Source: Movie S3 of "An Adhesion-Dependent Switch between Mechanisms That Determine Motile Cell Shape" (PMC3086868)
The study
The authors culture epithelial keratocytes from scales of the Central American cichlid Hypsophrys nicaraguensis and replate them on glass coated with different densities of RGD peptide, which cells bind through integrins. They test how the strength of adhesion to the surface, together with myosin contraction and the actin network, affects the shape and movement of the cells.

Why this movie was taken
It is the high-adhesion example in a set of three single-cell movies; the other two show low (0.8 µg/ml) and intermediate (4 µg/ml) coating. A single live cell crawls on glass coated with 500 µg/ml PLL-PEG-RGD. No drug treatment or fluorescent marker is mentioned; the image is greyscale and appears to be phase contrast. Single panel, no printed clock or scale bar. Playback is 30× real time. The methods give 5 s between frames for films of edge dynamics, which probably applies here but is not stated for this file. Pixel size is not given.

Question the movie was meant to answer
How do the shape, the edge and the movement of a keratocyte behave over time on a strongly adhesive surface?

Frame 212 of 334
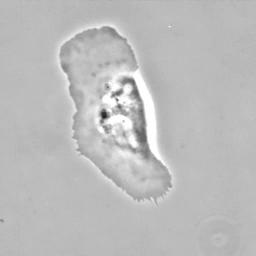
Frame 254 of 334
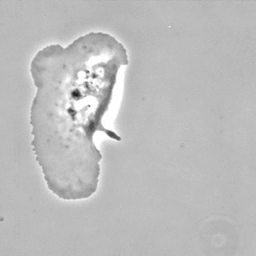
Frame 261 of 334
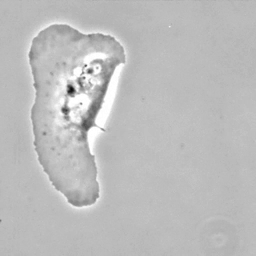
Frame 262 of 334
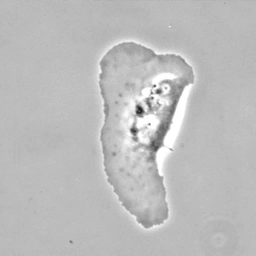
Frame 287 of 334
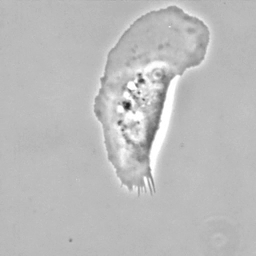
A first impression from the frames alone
The cell turns by adding new rear beyond a pinned corner, which becomes a cusp or spur and is then absorbed. Seen: at 181 the rear is one straight edge ending at the nucleus-side corner. At 191 a second bright concave arc lies beyond a cusp. The cusp's positions at 191 and 200 fall close to a straight line running inward from the 181 corner, while the arc on the vesicle side of the cusp shortens and the other lengthens. By 210 there is one rear edge at a new angle. At 248-261 a bright concave arc grows on the flank side of the spur, and by 267 it is continuous with the rear. At 305-310 bright edge lies on both sides of the torn tail, and by 314 the rear ends at a new corner formed by the newer lobe. Inference: the cusp is the old rear corner, not a catch within the old edge as note 10 implies. Former lamellipodial flank becomes taut rear within about a minute (at 5 s per frame), and the rotated line of the merged arcs sets the new heading. In these frames the rear takes over flank, but no front wave invades the rear.

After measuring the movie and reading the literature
Crawling cell's back edge pivots, absorbing side margin
In three turning episodes of one strongly stuck fish skin cell, the back edge swung round as its attached corner moved in or tore, and a modest piece of the cell's side joined the back edge; in two of the three, the new back edge did not match the direction the cell then travelled.

What cannot be tested here comes first: nothing was labelled, and no second plain high-adhesion movie was provided, so anchors, tension and cause are inferred. The evidence is three episodes in one cell.

A keratocyte on dense RGD swings its rear edge through roughly 130 degrees or more, in steps, late in this movie. The first reader proposed that each step is made by building new rear beyond a pinned old corner.

The visible events are real. In 3 of 3 episodes the nucleus-side flank carries dark teeth with bright gaps that widen, and flank margin joins the rear. "Only the old edge bent" fails.

The central identification fails for the best-described episode. The cusp seen at 191 and 200 does not descend from the corner of 181. It appears at 184-186 as a notch inside the old rear band, about 25 px from the corner fibre, and both are present until about 188. The rear splits into 52.6 and 19.9 px; the shorter old piece then fuses with about 17 px of flank. In episode two the spur truly is the old corner; in episode three a torn tail sits at the corner.

Adding flank is not the main source of rotation in episodes two and three. In episode two the old rear rotated about 33 degrees while separate from a flank arc that stayed near 20 px; merging added 24 px but almost no angle. In episode three 25 degrees came as the tail tore and the rear band shortened from 102 to 71 px, though rotation continued after merging. Episode one is divided: 53 to 31 degrees before any cusp, then 31 to about 13 while the flank-containing arc formed and merged, so flank addition may contribute there. The simplest reading is that the taut rear pivots as corner attachments slip.

The new rear line matches the following heading in only 1 of 3 episodes; in the other two it misses by 59 to 92 degrees. Whether the front leads is unresolved: the lag scan leans that way, but its two tracks disagree on the lag.

Repeats are weak: 0 clear of 4 other movies. S5 is suggestive; S1 and S2 were only sampled. Corner fibres were also absorbed at 129-140 here with little rotation.

The paper shows waves, asymmetry and vinculin-rich corners and stalled edges; Figures 1 and 3, the supplementary figures and Text S1 were not opened. Anchored rear fibres, and turning after one-sided ablation, are published. What remains is a modest, single-cell instance of known rear mechanics.

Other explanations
1. First reader: the cusp or spur is always the old corner and the turn is made by adding rear beyond it. For: episode 2 spur, torn tail in episode 3, and about half of the episode-1 rotation. Against: cusp and corner coexist about 25 px apart in episode 1; in episode 2 merging adds almost no angle. About 0.1 as a rule for all three.
2. Cusp is a catch inside the old edge (earlier note). Right for 1 of 3 (episode 1); wrong for episode 2.
3. No flank is converted, only the old rear is bent. For: about 20 px of the episode-1 arc is old rear. Against: tooth gaps fuse in at 188-189, the lower end moves from y=143 to 164, and the band gains about 24 px in episode 2. About 0.05.
4. Merged rear line sets heading. Match in 1 of 3 (310-318: 121 vs 122 deg). Mismatch after episode 1 (192 vs 133) and episode 2 (162-166 vs 74-86). About 0.1.
5. Front leads and rear follows. For: body-track error falls from 25 deg at lag 0 to 20 at +15 frames, centroid error from 33 to 17 at +40. Against: the two tracks give different best lags, the centroid minimum lies at the end of the range, its correlation dips (0.67 at lag 0, 0.64 at +15), and rear angle was interpolated in episode 1. Centroid motion also moves with lobe shape. Unresolved, about 0.4.
6. Halo or stage artefact: about 0.02; fibres and debris left on the glass are real.

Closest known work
Nearest opened: PMC6050267 (in parts). Same: keratocyte rear fibres connect left and right focal adhesions, detachment of fibre ends retracts the rear, and one-sided ablation turns the cell to that side. Different: no spontaneous turn by corner slip, no flank joining the rear. What is left as new is only the frame-by-frame description of that in one cell. PMC3086868 (in parts): source, waves and corner adhesions. PMC5705165 (in parts): model of turning by myosin in a small rear region; no discrete corner anchor. PMC5039689 and PMC4714978 (abstract openings only): contractile fibres in keratocytes; arcs fusing into tensioned bundles. A 2020 paper on rear mechanics steering migration is recalled from memory and was not found by title; it may be nearer and is untested.

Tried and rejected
Does the 181 corner become the 191 cusp? Rejected: both visible at 186-188. Does the episode-2 flank arc grow? Length flat; area rises from 79 to 176 px then falls to 107. Does the merged rear line give the heading? Match in 1 of 3, mismatch 59 to 92 deg in 2. Does the front lead? Lag scan inconclusive. First crop cut the vesicle-side arc after 193; the uncropped rerun is contaminated after 195. Other corner events in the movie: small corner fibres absorbed at 70-81 and 129-140 with no marked cusp and, at 129-140, little change in rear angle, so absorption does not always turn the cell. Not run: frame-by-frame scan of S5 and remaining figures (budget spent).

